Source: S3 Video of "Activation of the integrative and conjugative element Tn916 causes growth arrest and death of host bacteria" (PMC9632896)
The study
Tn916 is an integrative and conjugative element that sits in the bacterial chromosome and becomes active (excises and forms a circle) in only a small fraction of cells. The authors use a fluorescent reporter to follow single host cells in which it has become active.

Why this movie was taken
It follows the element in Enterococcus faecalis, a natural host. Per the caption the strain is ELC1529, with two chromosomal copies of Tn916-gfp (the main text cites the video next to another, single-copy strain, ELC1531). Cells were pre-treated with 2.5 µg/ml tetracycline to stimulate excision, then placed on a rich M9 agarose pad with tetracycline, propidium iodide and DAPI. Single panel: phase contrast with fluorescence overlaid. Green: GFP, made only after Tn916 has excised and circularised. Red: propidium iodide, which enters cells with damaged membranes. 27 frames; the printed clock runs 0 to 260 min (about 10 min per frame), though the caption says two hours. Scale bar 5 µm.

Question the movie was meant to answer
How do GFP-positive cells compare with GFP-negative neighbours in growth, division and propidium iodide staining over time?

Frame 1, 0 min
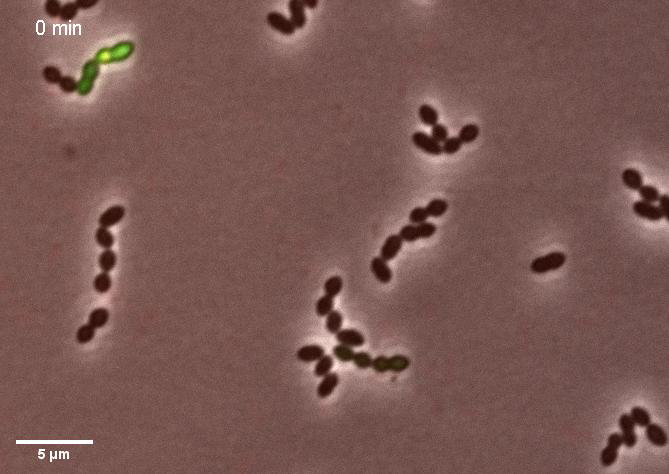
Each *Enterococcus faecalis* cell here carries two chromosomal copies of Tn916, which normally stay integrated and are inherited passively as the host divides. From other work, tetracycline increases transcription through tet(M) into the excision genes, whose products, integrase and excisionase, cut the element out and join its ends. Circularisation lets transcription run across the joined ends into the conjugation genes and, here, gfp. TetM protects the ribosomes, so cells that leave the element dormant should grow despite the drug. The experiment asks whether hosts with an active element can do the same, or stop dividing and lose membrane integrity, admitting propidium iodide.

Even after tetracycline pre-treatment, activation is confined to a minority. The ovoid cells sit in pairs and short chains, many constricted at midcell, as expected of a dividing population. One chain has a strongly GFP-positive stretch joined to two GFP-negative cells, so close relatives differ in element state. Four adjacent cells in the central cluster carry only faint GFP, probably from recent or weaker activation, or from GFP diluted by division. Contiguous positives suggest descent from an activated ancestor. The GFP-negative cells show no clear propidium iodide; a yellowish spot in the brightest pair could be dye entry or merely intense GFP.

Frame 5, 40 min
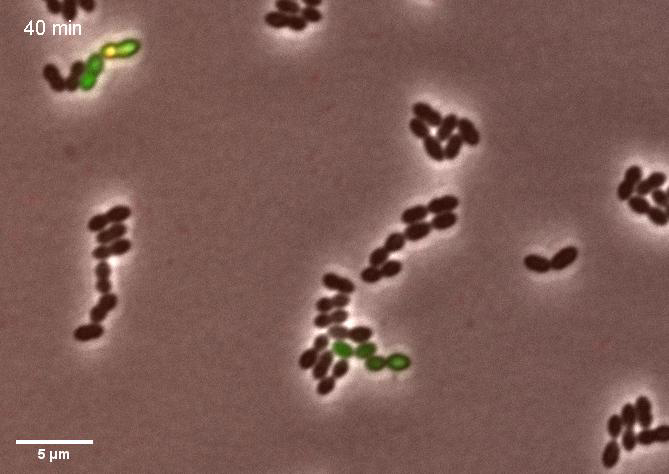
Hosts with a dormant element keep growing through the tetracycline, while hosts with an active element build up its products but do not divide. Most GFP-negative cells have elongated and constricted at midcell or split. The long chain went from six cells to nearly all paired daughters in 40 min, and the two negative cells joined to the bright chain also grew and constricted, so local conditions are not limiting.

The four faint cells in the cluster are still four, slightly plumper and steadily brighter. This favours recent activation over my earlier alternative of dilution by division. Continued synthesis and GFP maturation probably drive the rise, and lack of division would help retain the protein. The dimmer pair in the other positive chain also brightened without adding cells.

In the brightest pair, the spot has turned more orange and stays in one cell, which now makes propidium iodide entry through a damaged membrane the likelier reading. The still-brightening cells show no clear dye, so in them the arrest appears to precede any membrane failure.

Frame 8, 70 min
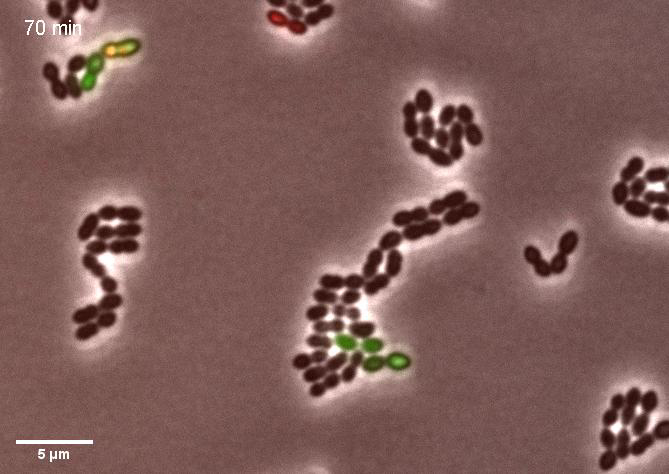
The dormant-element hosts have now roughly doubled their mass since the start, about half of that in the last 30 min, while the active-element hosts remain arrested; the difference therefore spans about one neighbour doubling. The compact negative group has gained about a third in area with several new cell bodies, the isolated pair has become four, and the two negatives joined to the bright chain have become about four. Their GFP-positive relatives have added none. The central four are still four, with GFP holding or rising slightly and no clear propidium iodide, so they can apparently keep their membranes intact while unable to divide.

In the brightest pair, the second cell has shifted gradually from GFP toward the mixed dye signal, suggesting that membrane damage now extends to both cells.

Death is not exclusive to visible activation: in another group, a GFP-negative pair took up dye in both cells within about 10 min. One of the two already had a paler core at 60 min, so its cytoplasm may have been changing before the dye entered. Shared injury or an incomplete septum could explain the synchrony; activation too weak to show GFP is possible but unsupported. Most negatives remain dye-free.

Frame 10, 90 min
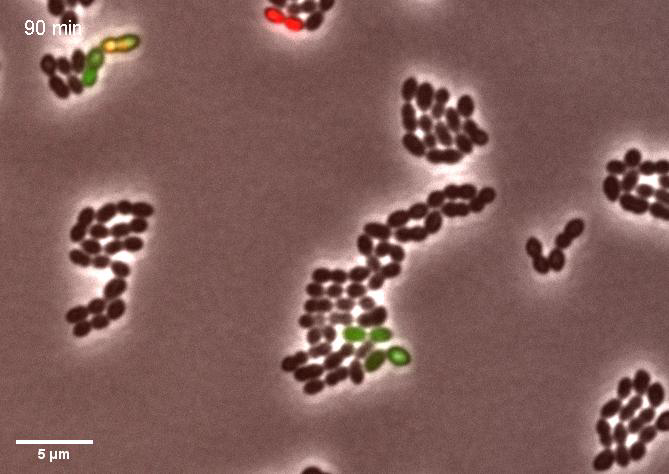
The dormant-element hosts keep adding cells with no sign of slowing, while every visibly GFP-positive host remains arrested. In the long chain, cells that were elongating have constricted and split, and the chain has buckled into parallel rows because sisters stay attached. The negatives beside the bright chain have also increased, to about six.

The central four still number four. The two outer ones have been tilted and shifted, probably by pressure from growing neighbours rather than their own growth. They are only about a fifth to a quarter larger in outline than at the start, so some wall expansion may continue without division. These four and the dimmer pair in the other chain still show no clear propidium iodide; the GFP-brightest of the four has only a faint rise in the dye channel. Prolonged arrest has not yet meant obvious membrane failure.

The brightest pair retains GFP with the dye signal, suggesting leakage too limited to empty the cytoplasm. The dying GFP-negative pair stains progressively more strongly, consistent with dye accumulating on nucleic acid, and does not grow. Paler negatives inside crowded clusters carry no dye; overlapping phase halos probably explain them.

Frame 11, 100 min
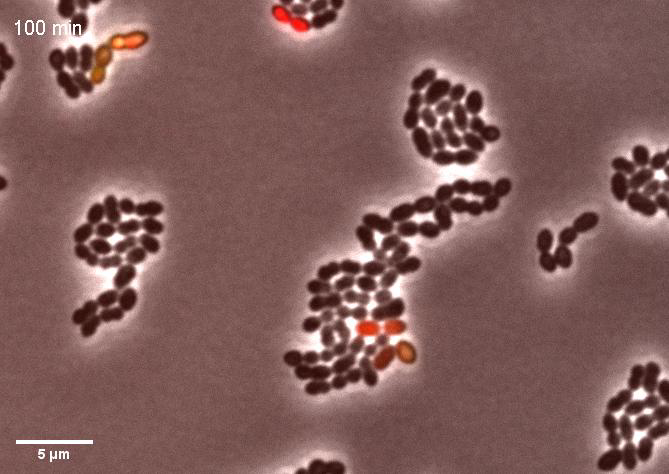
The remaining hosts with an active element all change state within one 10 min interval: the central four and the dimmer pair in the other chain gain strong signal in the propidium iodide channel and lose about 40 to 70% of their GFP signal, after at least 90 min of arrest without clear dye. The brightest pair shifts the same way. None adds a cell or changes outline. Taken at face value, their membranes have become permeable without gross lysis, perhaps through toxic products of the activated element.

The pattern leaves room for another cause. GFP-negative cells and the already dead pair do not change, so it is not a display change, yet two separate groups switch together. The dye-channel gain tracks each cell's GFP loss, and three of the four lose the same fraction, about two thirds. Dye entry that quenches or masks GFP could do this if a shared stress tipped all vulnerable hosts at once. So could conversion of GFP itself to a longer-wavelength form by the imaging light, known under low oxygen (PMC7405548); crowded, respiring colonies may be using up the oxygen.

Touching GFP-negative neighbours stay dye-free and keep elongating and constricting, which argues against drug, dye or crowding as a sufficient cause.

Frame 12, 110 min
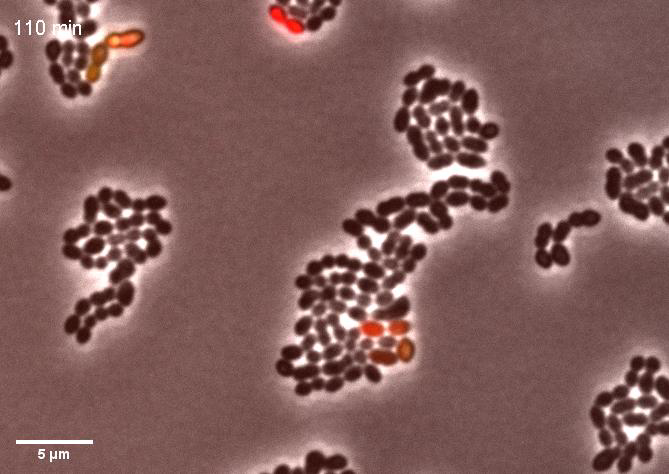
The hosts with an active element stay arrested and keep their new signal in the propidium iodide channel, while dormant-element hosts continue growing around them. The signal persists in the same central four cells and the dim pair of the other chain, so the change at 100 min was not a one-frame fluctuation. Background, GFP-negative cells and the earlier dead pair remain as they were, so it belongs to the GFP-positive cells alone. Persistence does not separate dye entry from altered GFP, because both would last. The unequal signals among the four fit cell-specific damage, but they also follow the GFP each cell had beforehand.

None of the four has divided or collapsed. The lower two have swung around, probably levered by GFP-negative cells growing in the gap between the pairs. Those neighbours remain dye-free, and the outer chains gain constrictions and cell bodies. The arrested hosts thus seem to persist as passive, wall-bound bodies, with no visible spread of damage to touching cells.

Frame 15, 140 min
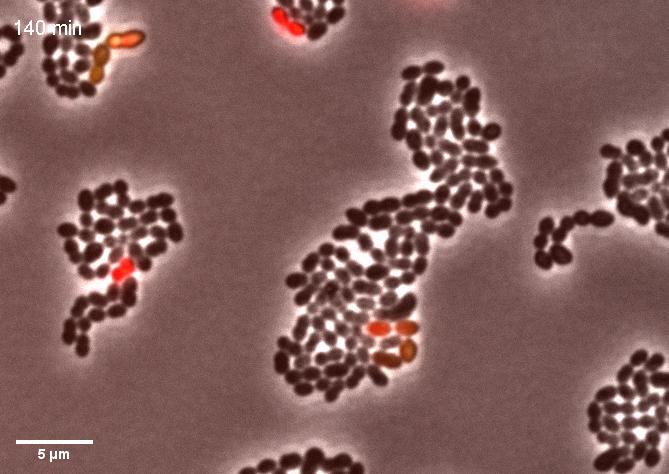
Membrane failure now strikes a second GFP-negative pair, so this kind of death is not confined to hosts with a visibly active element. In the left-hand group, two joined sister cells were dye-free at 120 min, then both stained strongly with propidium iodide by 130 min and stayed stained. No GFP-positive cell lies in that group, so contact with an activated host cannot explain it. As with the earlier pair, the near-simultaneous failure would fit an incomplete septum or inherited damage; transient activation below GFP detection remains a guess.

Other dormant-element hosts keep dividing: the isolated chain has lengthened, and the growing end of the chain leading out of the central cluster now packs against the neighbouring microcolony. Growth looks slow across this whole interval: the left-hand group gained only about 15% in area in 30 min, similar to its gain from 100 to 110 min alone. The slowing is shared by the field and may reflect uneven time between frames, so I would not infer precise rates.

The active-element hosts add no cells. The central four keep their unequal dye-to-GFP ratios, consistent with intact walls and a stable state since 100 min.

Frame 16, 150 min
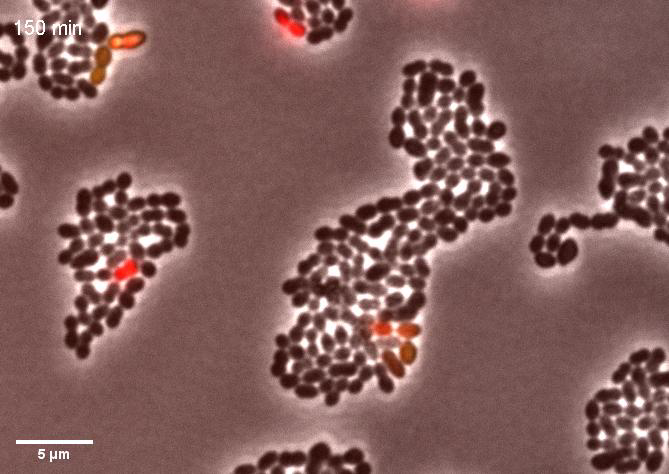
No further hosts lose membrane integrity in this interval. Dormant-element cells keep growing and dividing, and their growth now mostly rearranges the colonies. In the left-hand group, the trailing chain has folded against the main body and filled in with short, newly constricted cells around its dead pair. The isolated chain now reaches the neighbouring microcolony. Where the central colony is most crowded, dark outlines overlap, probably because sister cells that stay attached are buckling over one another.

The active-element hosts are moved by this growth without contributing to it. The central four are still four, and the lower elongated one has pivoted steeply, levered by GFP-negative neighbours. The most dye-rich cell looks shorter and blurred; tilting or being partly overlapped is likelier than lysis, and the faint glow on adjacent cells is probably its out-of-focus light rather than dye entry. Its partners keep their outlines and residual GFP, so their walls still resist the pressure whether or not their membranes leak.

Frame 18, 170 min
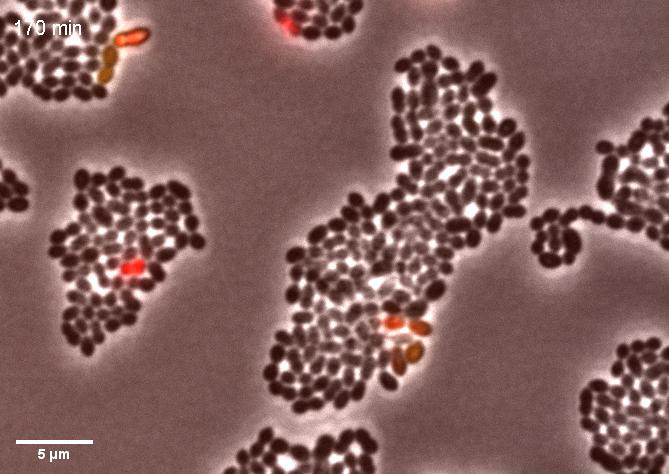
Dormant-element hosts still grow faster than they can spread, so new cells fill their colonies from within. The neck of the central colony has thickened from about two to four cells across to a broad band, its gaps have closed, and cells there look paler and overlap, probably tilting or buckling under pressure rather than losing integrity, since they stay free of propidium iodide. The isolated chain has curled more tightly as it adds cells.

The active-element hosts are again displaced without multiplying. The central four are still four and ride outward with the colony edge. The most dye-rich one has regained a clearer outline, which supports tilt or overlap over lysis at 150 min. In the brightest pair, the local GFP-rich spot has faded into a more uniform dye-dominated signal, probably from further leakage or quenching.

The first GFP-negative pair to die now gives a dimmer, diffuse dye signal as live neighbours crowd it. Burial out of focus is likely, but lysis or loss of nucleic acid is possible. The later dead pair stays bright, and no new cell clearly takes up dye.

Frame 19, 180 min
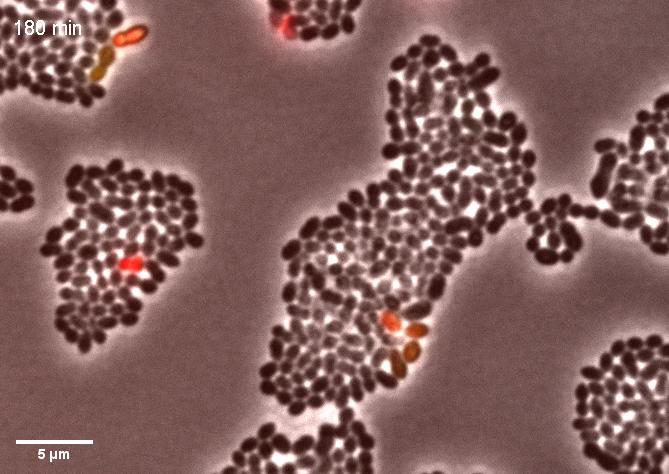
Dormant-element hosts keep growing right up against the active-element hosts. The GFP-negative cells bordering the central four on either side have both lengthened in 10 min without taking up dye, so contact with an arrested, dye-positive cell still does not halt a neighbour. Elsewhere, growth makes separate lineages meet. One edge of the central colony now touches the colony below through a bridging cell, and the curled isolated chain has come up against its side. Inside the central colony some gaps close while others open in the upper arm, as expected when attached cells slide and rotate rather than simply fill space.

The active-element hosts are still four, plus the two pairs in the other chain. The dye-rich member of the four has rotated, and the upper and lower pairs have been pressed together into an arc at the colony margin. Their outlines survive this pushing, so their walls probably remain largely intact. Each keeps its own dye-to-GFP ratio, and the dimmer pair of the other chain remains the most GFP-rich, consistent with a state that has changed little since 100 min.

No new cell clearly admits propidium iodide, and the later dead GFP-negative pair stays bright and undivided.

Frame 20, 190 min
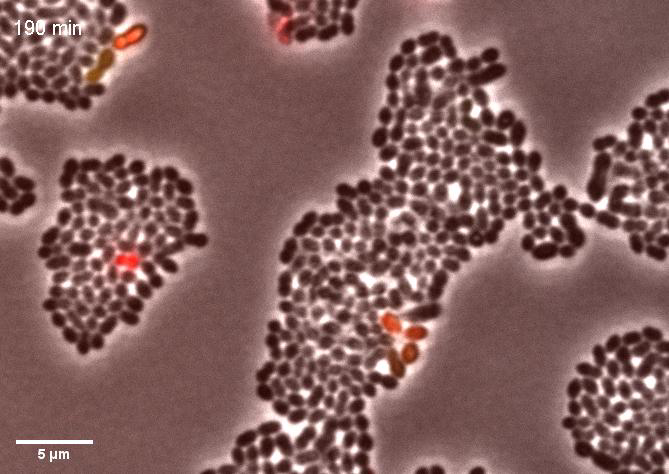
Dormant-element hosts complete the growth-to-division sequence right beside the dye-positive cells. The GFP-negative cell bordering the lower end of the central four, which was lengthening at 180 min, now has a clear midcell constriction. The one above the four has lengthened further without an obvious septum. Both exclude propidium iodide, so an arrested neighbour blocks neither elongation nor, in the lower cell, division. Growth has also turned the single-cell bridge to the colony below into a broad contact several cells wide.

In the right-hand part of the central colony's upper arm, a faint GFP signal now stands out from the surrounding cells in two touching cells, probably sisters, since one constricted cell occupied that place at 170 min. They carry no dye. Tn916 may therefore be activating anew, hours into growth and within a lineage that had been dividing GFP-negative; the signal is weak, so persistence is needed.

The active-element hosts remain four plus the two pairs, with intact outlines. The upper outer member of the four looks slightly more dye-dominated, possibly from continued GFP loss, but one interval is weak evidence. The dimmer pair in the other chain stays GFP-rich. The dead GFP-negative pair is merely shifted by its growing neighbours, and no new cell clearly stains.

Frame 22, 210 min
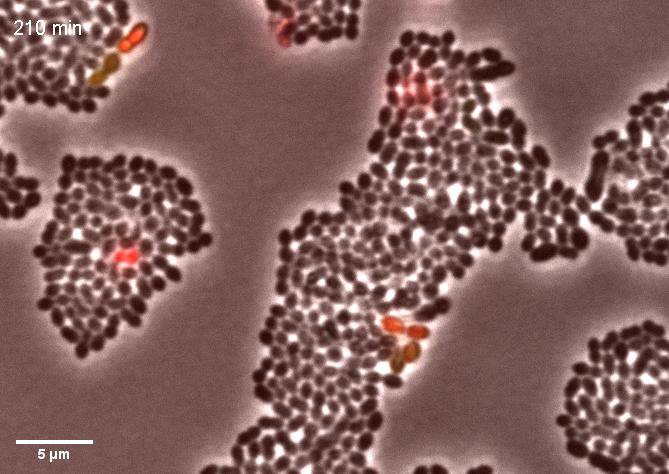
Membrane failure has now reached another site among hosts with no visible activation. In the upper arm of the central colony, propidium iodide signal appears by 200 min and persists at 210 min, without detectable GFP and far from the central four. It spreads diffusely across several cells, strongest in one or two places, so a few damaged cells lying out of focus probably cast light over intact neighbours. Darker, overlapping cells lay there at 190 min, so damage during buckling is possible, but so is the unexplained death seen in the earlier GFP-negative pairs. The two faintly GFP-positive cells lie elsewhere in the same arm; they keep their signal, stay undivided and show no clear dye, so late activation and this death do not coincide.

Other dormant-element hosts keep growing. The long cell above the central four, which lacked an obvious septum at 190 min, is now constricted, so cells bordering the four on both sides have progressed toward division. Growth has also closed the gap with the colony below.

The active-element hosts add no cells. The lower two of the four still have more GFP relative to dye than the upper two, consistent with lasting differences between the cells.

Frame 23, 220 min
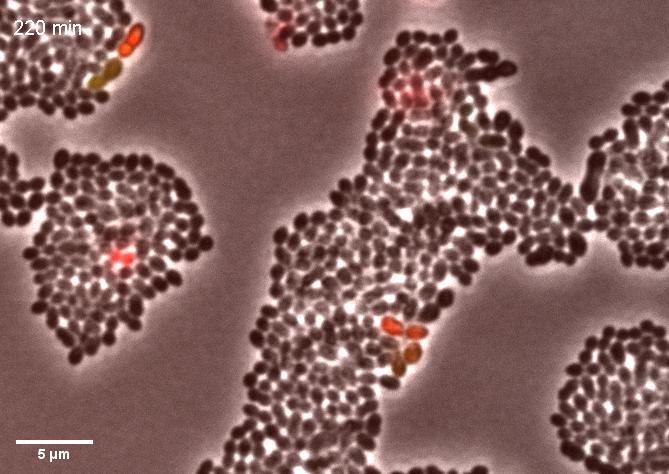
The two faintly GFP-positive cells in the right-hand part of the central colony's upper arm hold their signal without brightening, and neither has divided since they became visible at 190 min. Persistence over 30 min favours real, weak Tn916 activation in a lineage that had been dividing GFP-negative. The early positives brightened several-fold in 40 min, so this plateau is different: the element may be expressed weakly, or GFP may mature slowly if the crowded colony is short of oxygen. They carry no clear propidium iodide. Thirty minutes is too short to call them arrested.

Dormant-element hosts keep multiplying. The constricted cell above the central four has resolved into two rounded daughters, completing division beside the dye-positive hosts. Growth has broadened the contact with the colony to the right and brought the left-hand colony against its neighbour.

The active-element hosts add no cells and keep their outlines, and the dimmer pair of the other chain remains GFP-rich. In the upper arm, the diffuse dye signal has shrunk and dimmed since 200 min rather than spreading, which supports a few damaged cells, probably being buried, over propagating death.

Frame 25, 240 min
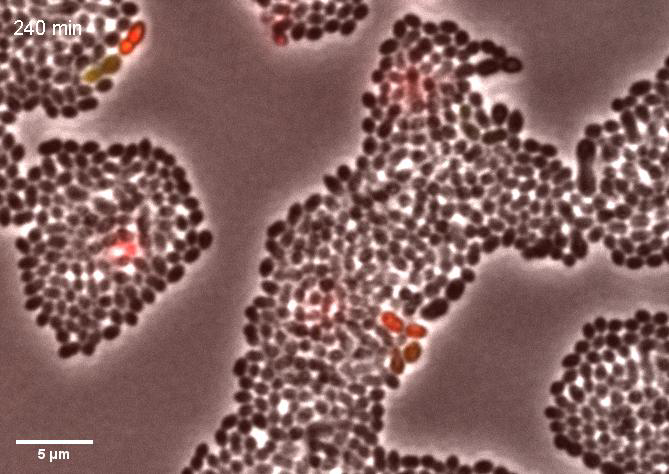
Membrane failure reaches another site with no visible activation, this time deep in the main body of the central colony. Propidium iodide signal, absent there at 220 min, appears by 230 min and persists at 240 min as a diffuse patch around several intact-looking outlines. One or two damaged cells lying above or below the others would explain that spread. The site lies several cells from the central four and shows no detectable GFP, so unexplained death or crowding damage is likelier than late activation.

The two faintly GFP-positive cells in the upper arm keep their signal and have not divided in the 50 min since it became clear, while the colony around them has grown. The adjacent elongated cell now shares the tint, and it too has stayed undivided, since about 140 min. Persistence favours real, weak Tn916 activation, but some dark, plump GFP-negative cells nearby have not divided either, so arrest remains unproven.

Dormant-element hosts have broadened the junction with the right-hand colony. The dead pair in the left-hand colony has become diffuse, probably as live cells crowd over it. The central four and both pairs in the other chain add no cells, and that chain's dimmer pair stays GFP-rich.

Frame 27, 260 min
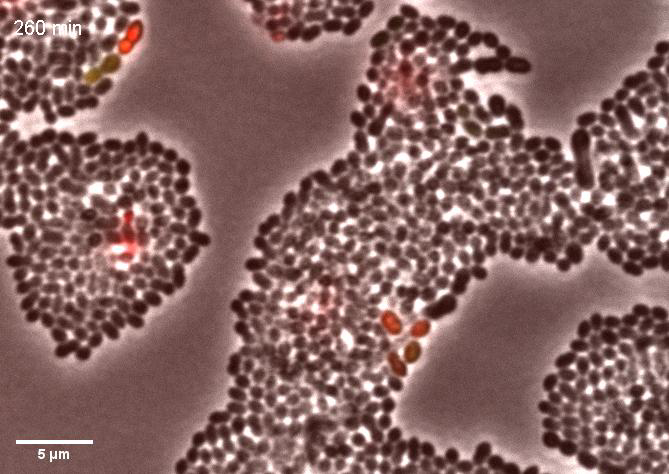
Dormant-element hosts are still dividing at the end of the movie, while hosts that were GFP-positive at the start have added no cells in 260 min. Beside the central four, the two GFP-negative daughters seen at 220 min have lengthened, and the nearer one may be constricting, so they are probably well into another cycle. The four have only been nudged apart; they keep their outlines, dye-channel signal and unequal residual GFP.

Faint GFP now appears at a second place: two neighbouring cells on the outer margin of the upper arm, which had no clear signal at 240 min. With the earlier trio, whose first two members have stayed weakly positive and undivided since 190 min, that makes five faint, dye-free positives in two clusters. This fits continuing sporadic activation followed by arrest, but the signal is weak and the new pair has just appeared.

A long, bulbous GFP-negative cell at the right-hand junction has not divided for about 110 min, so delayed division is not unique to visible activation. In the left-hand colony, a sharply outlined cell next to the dead pair is now strongly dye-positive where none was at 240 min; another death is the likelier reading, although growth may instead have brought a buried dead cell into focus.

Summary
Tn916 normally stays integrated and is copied with the *E. faecalis* chromosome. When it excises and circularises, its conjugation genes and gfp become transcribed. At 0 min, eight cells in two chains were GFP-positive. Their GFP-negative neighbours doubled in mass by about 70 min and went on to form crowded, merging colonies by 260 min despite tetracycline, presumably protected by TetM. The eight added no cells. The faint four in the central cluster brightened several-fold by 40 min, consistent with recent activation followed by arrest. Signal in the propidium iodide channel apparently reached the brightest pair first (one cell by 40 min, both by 70) and the other six together at 100 min, as their GFP fell by about 40 to 70%. All eight persisted to 260 min without gross lysis, pushed about by growing neighbours. Some GFP-negative cells also took up dye, around 70, 130, 200 and 230 min, and probably at 260. From about 190 min a few cells became faintly GFP-positive, five by the end. Times follow the printed clock, which disagrees with the caption.

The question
The movie answers this clearly for division, but only partly for death and mechanism. All eight initially GFP-positive cells stayed undivided while attached or touching GFP-negative cells multiplied (compare 0, 100 and 260 min), so shared drug, dye or crowding is not a sufficient cause. GFP-positive cells grew by about a quarter in outline at most. All eight eventually showed dye-channel signal (100 to 260 min), against a small minority of GFP-negative cells. In six, arrest preceded it by about 90 min. The limits are eight cells from only two chains, and dye-positive cells without GFP (70, 130, 200 and 230 min). The step at 100 min is also ambiguous. GFP-negative cells and an already dead pair did not change, so it is not a display effect, but it was synchronous and scaled with each cell's GFP loss. Membrane failure with GFP quenching is one reading; light-driven conversion of GFP to a longer-wavelength form at low oxygen (PMC7405548) is another. The movie cannot show which Tn916 product causes arrest, or whether two copies matter.

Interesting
1. Activation runs in families. The eight positives lay in two contiguous runs of four, and the late faint positives at 190 and 260 min were also neighbours, the first two probably sisters. An ancestor may have activated before its last divisions, or relatives may inherit a permissive state. The clustering is clear, its cause uncertain. Imaging lineages from before tetracycline addition, with a separate excision reporter, would distinguish these.

2. GFP-negative sisters die together. Two pairs, around 70 and 130 min, each stained in both cells within about 10 min. They may share cytoplasm, an injury or undetected activation. I am confident of the events, not the cause. A Tn916-free strain, a membrane dye for septum closure and a more sensitive reporter would test this.

3. Dye-positive hosts keep their shape and some GFP for over 150 min. In the companion *B. subtilis* movies, GFP-positive cells acquire dye one by one, and GFP largely disappears as they do. Either these enterococci leak only slightly behind intact walls, or part of the signal is altered GFP. I cannot separate these. A pad without propidium iodide, a dye in another channel and a non-fluorescent-protein reporter would.

